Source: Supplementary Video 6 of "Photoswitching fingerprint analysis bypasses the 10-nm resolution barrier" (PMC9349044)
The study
The authors attach Cy5 dyes to DNA origami at set spacings (18, 9, 6 or 3 nm), fix the origami to glass, and use single-molecule localization microscopy (dSTORM and DNA-PAINT) to ask how the dyes' fluorescence over time relates to their number and spacing.

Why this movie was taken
It is the reference sample, origami carrying only one Cy5 each, for comparison with origami carrying four. There are no cells. Origami are held on the coverslip by a biotin-based link in thiol photoswitching buffer and lit continuously with red light (about 640 nm, roughly 5 kW per square cm) on a wide-field microscope. Grey signal is Cy5 fluorescence. Single panel. Recorded for 10 min at 5 ms per frame; the file has fewer frames than that implies, so how frames were sampled or combined is not known. Scale bar 2 µm. Whether the buffer contained an oxygen scavenger is not stated for this movie.

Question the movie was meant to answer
How does the fluorescence of origami carrying a single dye behave over time under continuous irradiation?

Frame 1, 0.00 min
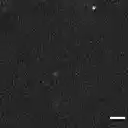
Each unit of this system is a DNA origami held to the coverslip by biotin and carrying one Cy5, so every emitter works alone, with no second dye within nanometres to exchange energy with. Cy5 absorbs red light and normally returns to its ground state by fluorescing, but it occasionally crosses into a long-lived triplet state. From other work, thiolate in such buffers then reacts with the excited dye, probably by electron transfer followed by addition to its polymethine chain, which breaks the conjugation and leaves it dark. The adduct can later release the thiol and restore fluorescence, until irreversible bleaching ends the cycle. The experiment asks how often, how long and how late a lone dye emits, the baseline against which four-dye origami can be judged.

At this moment nearly all the dyes appear to be off: only one Cy5 shines strongly, with a second, much fainter signal near mid-field, perhaps a dye that emitted for only part of the exposure. That sparseness fits a population already mostly driven dark, though this frame cannot show when that happened. Dark origami look the same as bare glass, so their number is unknown, and the faint patterned background is compression, not emission.

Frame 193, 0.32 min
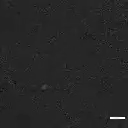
Both Cy5 dyes that were emitting have gone dark, the strong one and the faint one, each within about a second, and neither is lit again at the moments sampled up to 0.32 min. For a lone dye, a switch-off removes the whole signal of its origami, because no neighbour remains to emit. Thiol addition or permanent bleaching would look identical here, and only a later flash at the same place would tell them apart.

Other origami then take their turn. Strong flashes come from separate places at 0.02, 0.08 and 0.18 min, a somewhat weaker one at 0.20 min, and a faint, broad one at 0.32 min, roughly 2 µm from the earlier faint emitter; between them the field is mostly empty. Since origami are anchored, these are probably different dyes that have each shed their thiol and returned to the fluorescent state, though a stray impurity is possible. From other work, Cy5 under such intense light stays on for only milliseconds and off for seconds or longer, so many flashes probably fall between these sampled moments.

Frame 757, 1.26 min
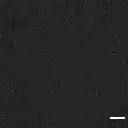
Cy5 dyes keep returning to fluorescence on separate origami, mostly singly but sometimes together. Strong flashes come at 0.33, 0.43 and 0.48 min; at 0.65 min three widely separated origami are lit in the same moment, one of them at the border. After two more strong flashes near 0.75 min the field stays nearly empty for about 10 s, a faint emitter appears at 0.95 min about 2 µm from the 0.48 min site, and no clear emitter remains at 1.26 min. Release at random, independently on each origami, would give both the gaps and the coincidences.

One anchored site flashes at 0.18 min, is dark at the sampled moments between, and is lit again at the same place at 1.14 min. Two unresolved origami could mimic this, but most simply one dye was captured reversibly and later released, so its loss at 0.18 min was not bleaching. From other work, the thiol adduct barely absorbs red light, which shelters the dye until the thiol comes off, by heat or by weak absorption of the red light itself (PMC9884076). Flashes between sampled moments are missed, so the true dark period may be much shorter than a minute.

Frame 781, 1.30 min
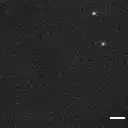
Two Cy5 dyes return to fluorescence almost together: both are absent at 1.26 and 1.28 min, and both shine strongly at 1.30 min, so each came on within about a second. Their origami lie roughly 4 µm apart, whereas energy transfer between dyes fades beyond about 10 nm, so neither can have triggered the other. Dyes recovering independently and at random should sometimes coincide, and one overlap among mostly empty moments is no sign of coordination.

Their similar brightness fits one dye per origami, each emitting for much of the exposure, though it cannot by itself count dyes. The dark field at 1.26 min was therefore a gap between flashes, not the end of the population: at least these two dyes remain unbleached after more than a minute of intense light, probably because they spent most of it in a protected dark state. One of them lies within about 0.1 µm of the strong flash at 0.33 min, so it is probably the same dye, captured then and now released; the other has not been seen before at the sampled moments.

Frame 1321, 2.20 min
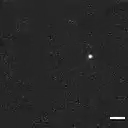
The lone dyes keep switching independently, and several now return at places that have already flashed. Both Cy5 dyes lit at 1.30 min are dark about a second later. One origami then emits at three successive moments, 1.34 to 1.37 min, with a marked dip in the middle one, as if its dye switched off and on again within those two seconds. Two others flash strongly beside it in the same interval. Another site is lit at 1.62 and again at 1.85 min, and strong flashes come from new places at 1.92 and 1.97 min. About three emitters are lit at 2.05 min; the very faint one occupies the place of the faint flash at 0.95 min. All are off by 2.20 min, when a different origami, about 2 µm from the nearest of them, shines strongly.

A return to the same place means the earlier switch-off was probably reversible thiol capture, unless a second, unresolved origami lies there. The strong dye at 2.20 min need not mean a second dye. The faint site is faint both times, which points to something fixed at that origami, such as dye orientation, at least as much as to a dye switching partway through the exposure.

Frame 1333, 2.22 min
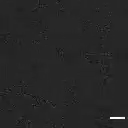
The Cy5 that shone strongly at 2.20 min has lost its whole signal by the next moment, about a second later, leaving no detectable emitter in the field. Its loss leaves no dimmer remainder, as expected when one dye carries all of an origami's emission. It also mildly favours one dye over two unresolved origami, though two could both switch off within a second.

The second is only an upper limit. At this intensity I estimate that Cy5 is excited roughly ten million times per second, so even a rare crossing into the triplet gives thiolate many chances to capture it, probably within milliseconds. A triplet pause alone is unlikely to explain the loss, since triplets usually last micro- to milliseconds, although a brief one could coincide with a short exposure. Thiol capture and bleaching remain indistinguishable unless this origami flashes again.

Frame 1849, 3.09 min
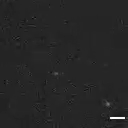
The lone Cy5 dyes are still recovering past three minutes, and repeated returns to the same places show that much of the earlier darkness was reversible. The field is empty at 2.37, 2.51 and 2.66 min, but flashes fall between: one site is lit at 2.29 and again at 2.56 min, and one origami near the border shines at 2.97 min with almost the same brightness as at 1.97 min. The dye that shines at 2.81 min occupies the place that was lit from 1.34 to 1.37 min. Of the two emitters about 8 µm apart at 3.09 min, the mid-field one lies within about 0.1 µm of the faint signal seen at the very start and is again faint. The other is roughly 1.2 µm from the 2.81 min site, too far to be the same anchored origami.

With no neighbour to feed it energy, each dark dye probably waits for its own adduct to break down, by heat or by weak absorption of the red light. Such returns are far more often at earlier sites than scattered flashes would give by chance, so they are unlikely to be stray dye landing on the glass. A second origami closer than the optical resolution could still mimic any one of them.

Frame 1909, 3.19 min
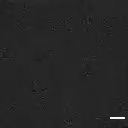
One anchored Cy5 site emits at two successive moments: the emitter nearer the field's edge at 3.09 min is lit at the same place, somewhat dimmer, about a second later. Such persistence is rare, though an origami did the same from 1.34 to 1.37 min. The dye may have escaped thiol capture unusually long, or been captured, released its thiol and flashed again in between. One short flash straddling two frames is unlikely, because many file frames separate these moments. Two unresolved origami remain possible.

The other 3.09 min dye is already off by 3.10 min, and both are dark from 3.12 min onward, so the two origami switched off separately. A third dye, several micrometres from both, shines only at 3.17 min and is off by 3.19 min. Capture and recovery thus still operate dye by dye, with on-times that probably vary widely, as expected if switch-off is a random event. The mid-field dye has already returned to the same place since the start, so its darkness is probably thiol capture again; for the other two, capture and bleaching are unresolved.

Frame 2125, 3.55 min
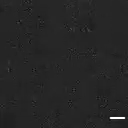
The lone Cy5 dyes remain mostly dark, with single origami still recovering independently. One dye is lit at the field's border at 3.31 min, an interior dye shines strongly at 3.34 min, another border dye about 11 µm from the first is lit at 3.43 min, and a second bright interior dye follows a second later. Each is dark again at the next sampled moment, so each on-period fits within about 2 s and was probably far shorter. Because the border cuts through two of these signals, their brightness says little about dye number. No clear emitter remains at 3.55 min.

Only red light is reported here. In work on the related dye Alexa Fluor 647, adducts are released both thermally and by the red read-out light itself, the second route rising in proportion to intensity, and shorter-wavelength light also restores fluorescence (PMC9884076). Either route would free dyes one at a time. The average number lit depends on both how many dyes survive and what fraction of time each emits, so these sparse flashes cannot by themselves separate long thiol-bound periods from gradual bleaching.

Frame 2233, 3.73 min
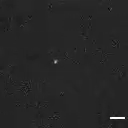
One lone Cy5 now emits at successive moments, while its neighbours switch independently. It appears at mid-field by 3.69 min alongside a brighter dye roughly 3.7 µm away. A second later the neighbour is off, but this dye remains lit at the same place with similar brightness through 3.73 min. One short flash straddling two frames cannot explain that. Carried-over image content is also unlikely, because the brighter neighbour vanished cleanly and the background around the dye changes from one moment to the next.

The same place was lit once before, at 3.02 min, and was dark at every sampled moment in the 40 s between. Most simply, this dye was captured, sat dark as its thiol adduct for at least part of that time, and has now been released, which is an on–off–on cycle on one origami. Two unresolved origami remain possible.

Elsewhere, dyes flashed strongly at 3.58, 3.62 and 3.66 min, the second at a place already lit at 2.29 and 2.56 min, and each was off within about a second. Recovery thus continues beyond 3.5 minutes in scattered flashes.

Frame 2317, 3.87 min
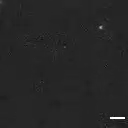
The Cy5 that came on at mid-field by 3.70 min stays detectable at every sampled moment through 3.77 min, then loses its whole signal by 3.80 min. Its brightness is roughly steady apart from a drop of about a third at 3.74 min, and its complete loss favours one dye over two unresolved origami. Four seconds of unbroken emission would be surprising: at my earlier estimate it would require tens of millions of excitations, more than Cy5 usually survives. The dye therefore more likely shuttled through short dark states between and within these moments, as the brief drop would fit, or the sampled frames cover less real time than labelled. No dark gap is resolved within this run.

Other origami switch independently: a dye at the field's border shines only at 3.80 min, none is clear at 3.82 or 3.84 min, and another lights several micrometres away at 3.87 min, with a faint, cut-off signal at a corner. Some dyes thus remain unbleached, probably after long thiol-bound periods.

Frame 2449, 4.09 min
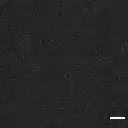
The lone Cy5 dyes have all gone dark again: the dye lit at 3.87 min and the cut-off corner signal are both gone by 3.90 min, and no clear emitter appears at any sampled moment through 4.09 min, about 12 s. With a single dye per origami, each capture by thiol or each bleaching event silences that origami completely, so the field can empty whenever no adduct happens to release its thiol.

This silence does not show that the population is exhausted. About two thirds of the earlier moments, taken roughly a second apart, also lacked a clear emitter. Thirteen empty ones in a row are unlikely from any given start, but one run of about that length is expected in a recording of several hundred moments. Very short flashes between these moments, or faint ones lost to compression, may also be missing. Gradual bleaching would lengthen such gaps too; only a persistent fall in flash rate could suggest it, and a lengthening of the dark periods would look similar.

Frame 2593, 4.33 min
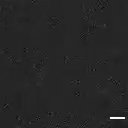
The silence ends at 4.11 min, when a Cy5 returns to fluorescence with a faint one several micrometres away, and the population becomes active again. One dye shines strongly at 4.23 min, two together at 4.26 min, a weak one at 4.28 min, and strong ones at 4.29 and 4.31 min, all on separate origami. Each is dark at the next sampled moment, about a second later, so each on-period was short; none is lit at 4.33 min.

The dye at 4.23 min occupies the place, within about 0.1 µm, of the bright neighbour that vanished at 3.70 min. It had therefore probably been sheltered as its thiol adduct for at least part of that half minute, rather than bleached. The dyes that flash here have survived more than four minutes of intense light.

The quiet run lasted only about 12 s and was followed at once by a run of flashes, as independent random release should sometimes give. It is no evidence that flashes are becoming rarer.

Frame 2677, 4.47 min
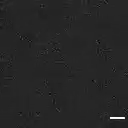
Lone Cy5 dyes return to fluorescence in quick succession, showing that the population keeps a reserve of unbleached dyes beyond 4.4 minutes. A weak emitter appears at mid-field at 4.38 min, a strong one about 5 µm away at 4.40 min, another strong one about 10 µm from the second at 4.42 min, and a weak one at 4.46 min. Each is lit at only one of these sampled moments, which are about a second apart, and no clear emitter remains at 4.47 min.

The 4.42 min dye is at the very place that shone at 4.29 min and was dark at the sampled moments between. This is probably one dye captured by thiol and released within about 8 s, so recovery can be quick as well as slow. That spread is expected if each adduct breaks down at random. Two unresolved origami are a less likely alternative, because the position and brightness match closely.

These origami are much too far apart to exchange energy, so the cluster of flashes needs no cause beyond independent release. Slow bleaching remains possible, because so few flashes cannot reveal a gradual decline.

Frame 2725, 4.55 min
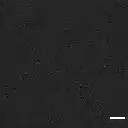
The lone Cy5 dyes keep returning to fluorescence: three more flash within about 2 s, and none is clearly lit at 4.55 min. Two origami about 15 µm apart shine together at 4.50 min, having been dark at 4.47 min, and both have lost their whole signal by 4.51 min. A third, about 7 µm from the nearer of them, shines strongly at 4.52 min and is then off. Each on-period therefore lasted under about 2.5 s, probably far less, before thiol capture or bleaching ended it.

One of the 4.50 min pair is at the place lit at 4.26 min, so it too has probably gone through thiol capture and release, here within about 14 s.

Seven flashes now fall within some 9 s. Independent release at the average rate so far, about one flash every 2 to 3 s at the sampled moments, would give as many in roughly one such window in fourteen, so no shared cause is needed. Energy transfer cannot span micrometres, and the flashes are no sharper or broader than earlier ones, which argues against drifting focus. This renewed activity shows that bleaching has not exhausted the dyes by 4.5 minutes.

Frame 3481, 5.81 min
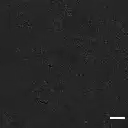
Lone Cy5 dyes are still returning to fluorescence well past five minutes on separate origami, mostly singly and sometimes several at once: one interior and two border emitters are lit together at 4.66 min. A border dye flashes at 4.97 min, a strong interior one at 5.13 min, a weaker one at 5.18 min and another strong one at 5.39 min, with more between. About a quarter of the moments in this interval contain an emitter, slightly below the one third seen before, and none is clear at 5.60 min.

Some dyes reappear after minutes. One site that was strong at 0.62 min shines at the same place, with similar brightness, at 5.73 min; another from 0.58 min is lit at 5.16 min. At my earlier estimated rate, continuous cycling for that long would mean billions of excitations, far beyond what Cy5 usually survives, so these dyes had probably spent nearly all the time sheltered as thiol adducts. They may have flashed in between unseen. In related work on Alexa Fluor 647, adducts kept from extra light lasted some 260 to 620 s on average (PMC9884076). Return to an old site also argues against freshly landed dye, and sustained thinning by bleaching is still not evident.

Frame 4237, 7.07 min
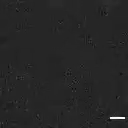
The lone Cy5 dyes keep recovering near seven minutes at an undiminished pace. Between 6.02 and 6.44 min strong flashes come from separate origami at 6.05, 6.14, 6.25, 6.30 and 6.35 min, and many more follow, including a strong one at 6.86 min; none is clear at 7.07 min. Several are returns: the dye at 6.25 min sits where flashes came at 1.97 and 2.97 min, with similar brightness each time, and the mid-field dye that emitted so long near 3.7 min is lit again at 6.63 min.

The weak emitter at 6.65 min, about 8 µm from the 6.86 min site, is lit for two successive moments. It too is an old site, seen five times since 1.62 min, and it has been weak each time. Its faintness therefore probably belongs to that origami, perhaps through dye orientation, rather than to a dye caught switching partway. Survivors return with their usual brightness, as expected if bleaching of a single dye is all-or-none and makes flashes rarer rather than dimmer.

About one third of the moments in this interval contain an emitter, the same as early on, so neither bleaching nor slower thiol release has visibly thinned the population.

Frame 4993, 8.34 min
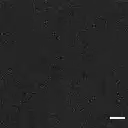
The lone Cy5 dyes still recover past eight minutes, so some of them have outlasted most of the recording. A moderately bright dye is lit at 7.28 min and another, about 14 µm away, shines strongly at 7.71 min. Strong flashes continue at 7.78, 7.87, 7.97 and 8.08 min, and one of the brightest of the movie comes at 8.28 min before the field is empty at 8.34 min.

Many are returns to known places. The 8.28 min dye is at the site lit at 7.78 min, the 7.97 min dye at that of 6.86 min, and a dye at 7.68 min matches, to within a few tens of nanometres and with similar brightness, one that flashed at 0.02 min. That dye was probably captured and released, perhaps many times unseen, and still emits as well as at the start. Such close return also shows that the anchored origami and the microscope have hardly drifted.

Emitters are present in about 30% of the moments here, against 32% in the first six minutes. A slight loss of dyes to bleaching, or slightly slower adduct release, could hide in that difference, but no decline is shown.

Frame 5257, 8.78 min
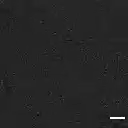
The lone Cy5 dyes still recover separately after more than eight and a half minutes. One origami shines at 8.41 min, a second about 11 µm away at 8.48 min, and a weaker third, about 4 µm from the second, at 8.70 min; two more flash between them. Each of these three is lit at one sampled moment only, and none is clear at 8.78 min. The 8.48 min site has flashed three times before, first at 2.29 min, and the 8.70 min site was strong at 7.87 min, so here one place has given both a strong and a weak flash.

How often sites repeat measures the dark reserve. Up to now flashes have come from roughly 110 resolvable places, about two in five of them more than once, which implies nearly two hundred usable origami in the field. Only about one dye in three moments is lit, so each dye is on for roughly one part in five hundred of the time. That lies within the 1 in 460 to 1 in 4,600 reported for the related dye Alexa Fluor 647 in thiol buffers (PMC9884076). One dye therefore seldom flashes just when sampled, and most sites are seen only once or twice.

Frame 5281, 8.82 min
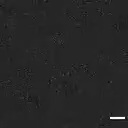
The lone Cy5 dyes are all dark, or too faint to detect, at every moment from 8.78 to 8.82 min, so no origami visibly recovers or switches off. A gap of about 2 s is expected when each dye spends nearly all its time thiol-bound and roughly two thirds of the sampled moments are empty. It says nothing new about bleaching, because a thiol adduct awaiting release and a destroyed dye are equally silent.

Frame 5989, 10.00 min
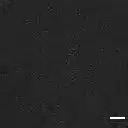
The lone Cy5 dyes keep recovering into the last half minute. One origami is lit near the field's edge at 9.21 min and another, about 16 µm away, at 9.61 min, with other flashes before and after; the recording ends at 10.00 min with no clear emitter. The 9.61 min dye is at the place that has flashed repeatedly since 1.62 min. A strong flash at 9.55 min is at a site last seen at 2.49 min, with the same brightness, and one at 9.70 min is at a site seen only at 0.08 min. A dye can thus regain full emission after minutes of irradiation, probably because it spent them mostly as its thiol adduct.

Over the whole recording, about 31% of moments contain an emitter, and the first and second halves give 114 and 102 flashes, a difference that chance easily explains. Strong bleaching is therefore excluded for most dyes, though a modest loss, or slightly slower thiol release, would not be noticed.

Overall, the population behaves as independent, mostly dark switches that return to the same anchored places. On-times are usually too short to resolve, since only about one lit dye in twenty is still lit a second later.

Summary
Each DNA origami works as one light switch, because its single Cy5 has no neighbour within nanometres to exchange energy with. From other work, red light excites Cy5 until thiolate captures it, probably through the triplet state, and the dye stays dark until the adduct releases the thiol or bleaching ends the cycle.

At 0.00 min one dye shone strongly and one faintly, so most were probably already dark; their initial switch-off was not seen. Separate origami then flashed throughout, usually one to three at a time: two at 1.30 min, five strong flashes from 6.05 to 6.35 min, others as late as 9.55 and 9.70 min. At moments about a second apart, the field was empty about two thirds of the time, including 2.22, 7.07 and 10.00 min; the longest gap was about 12 s, from 3.90 to 4.09 min. Flashes returned to the same places far more often than chance, for example at 0.33 and 1.30 min, 0.02 and 7.68 min, and 7.78 and 8.28 min. These dyes had therefore probably been held as thiol adducts, not bleached.

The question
Lone-dye origami give brief, isolated flashes separated by darkness, return at the same site, and keep doing so for the whole recording with little change in rate: 114 flashes in the first half of the sampled moments and 102 in the second. The number lit at once follows what independent dyes would give. Only about one lit dye in twenty is still lit a second later, and repeat visits imply nearly two hundred usable origami, each on for roughly one part in five hundred of the time. Complete signal loss within about a second, as from 2.20 to 2.22 min, fits one dye per origami. By contrast, in a companion movie of 3-nm four-dye origami, counted the same way, about half of all flashes fall in the first minute, so an early loss of that kind would have been noticed here.

The frames cannot give on-times, off-times or bleaching rates: exposures of 5 ms were sampled or combined in an unknown way, and flashes between sampled moments are missed. A modest loss by bleaching would not be detected.

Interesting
First, one Cy5 stayed detectable from 3.69 to 3.77 min, after an earlier flash at the same place at 3.02 min. Carried-over image content is unlikely, because its neighbour vanished and the background changed. It may have escaped thiol capture unusually long or blinked rapidly; two unresolved origami could mimic this. Confidence is low. The raw 5 ms trace, with photon counts and localizations, would decide.

Second, brightness tends to belong to the origami. One site was weak in all eight of its appearances from 1.62 to 9.60 min, while another was strong at 1.97, 2.97 and 6.25 min. Dye orientation or local surroundings may set how brightly each dye emits. Such steady brightness is also easier to explain if each frame is one short exposure than if many are pooled. Confidence is moderate that sites differ, low about the cause. Photon counts per exposure and rotating the excitation polarization would separate these.

Third, flashing persisted with little decline and at the same sites, suggesting a large, bleaching-protected reserve of thiol adducts. Confidence is fairly high, because returns to old sites make landing contaminants an unlikely source. Near-ultraviolet light at the end should release surviving adducts but not revive bleached dyes; origami without Cy5 and an independent origami label would identify true sites, and varying thiol concentration or pH would test the mechanism.

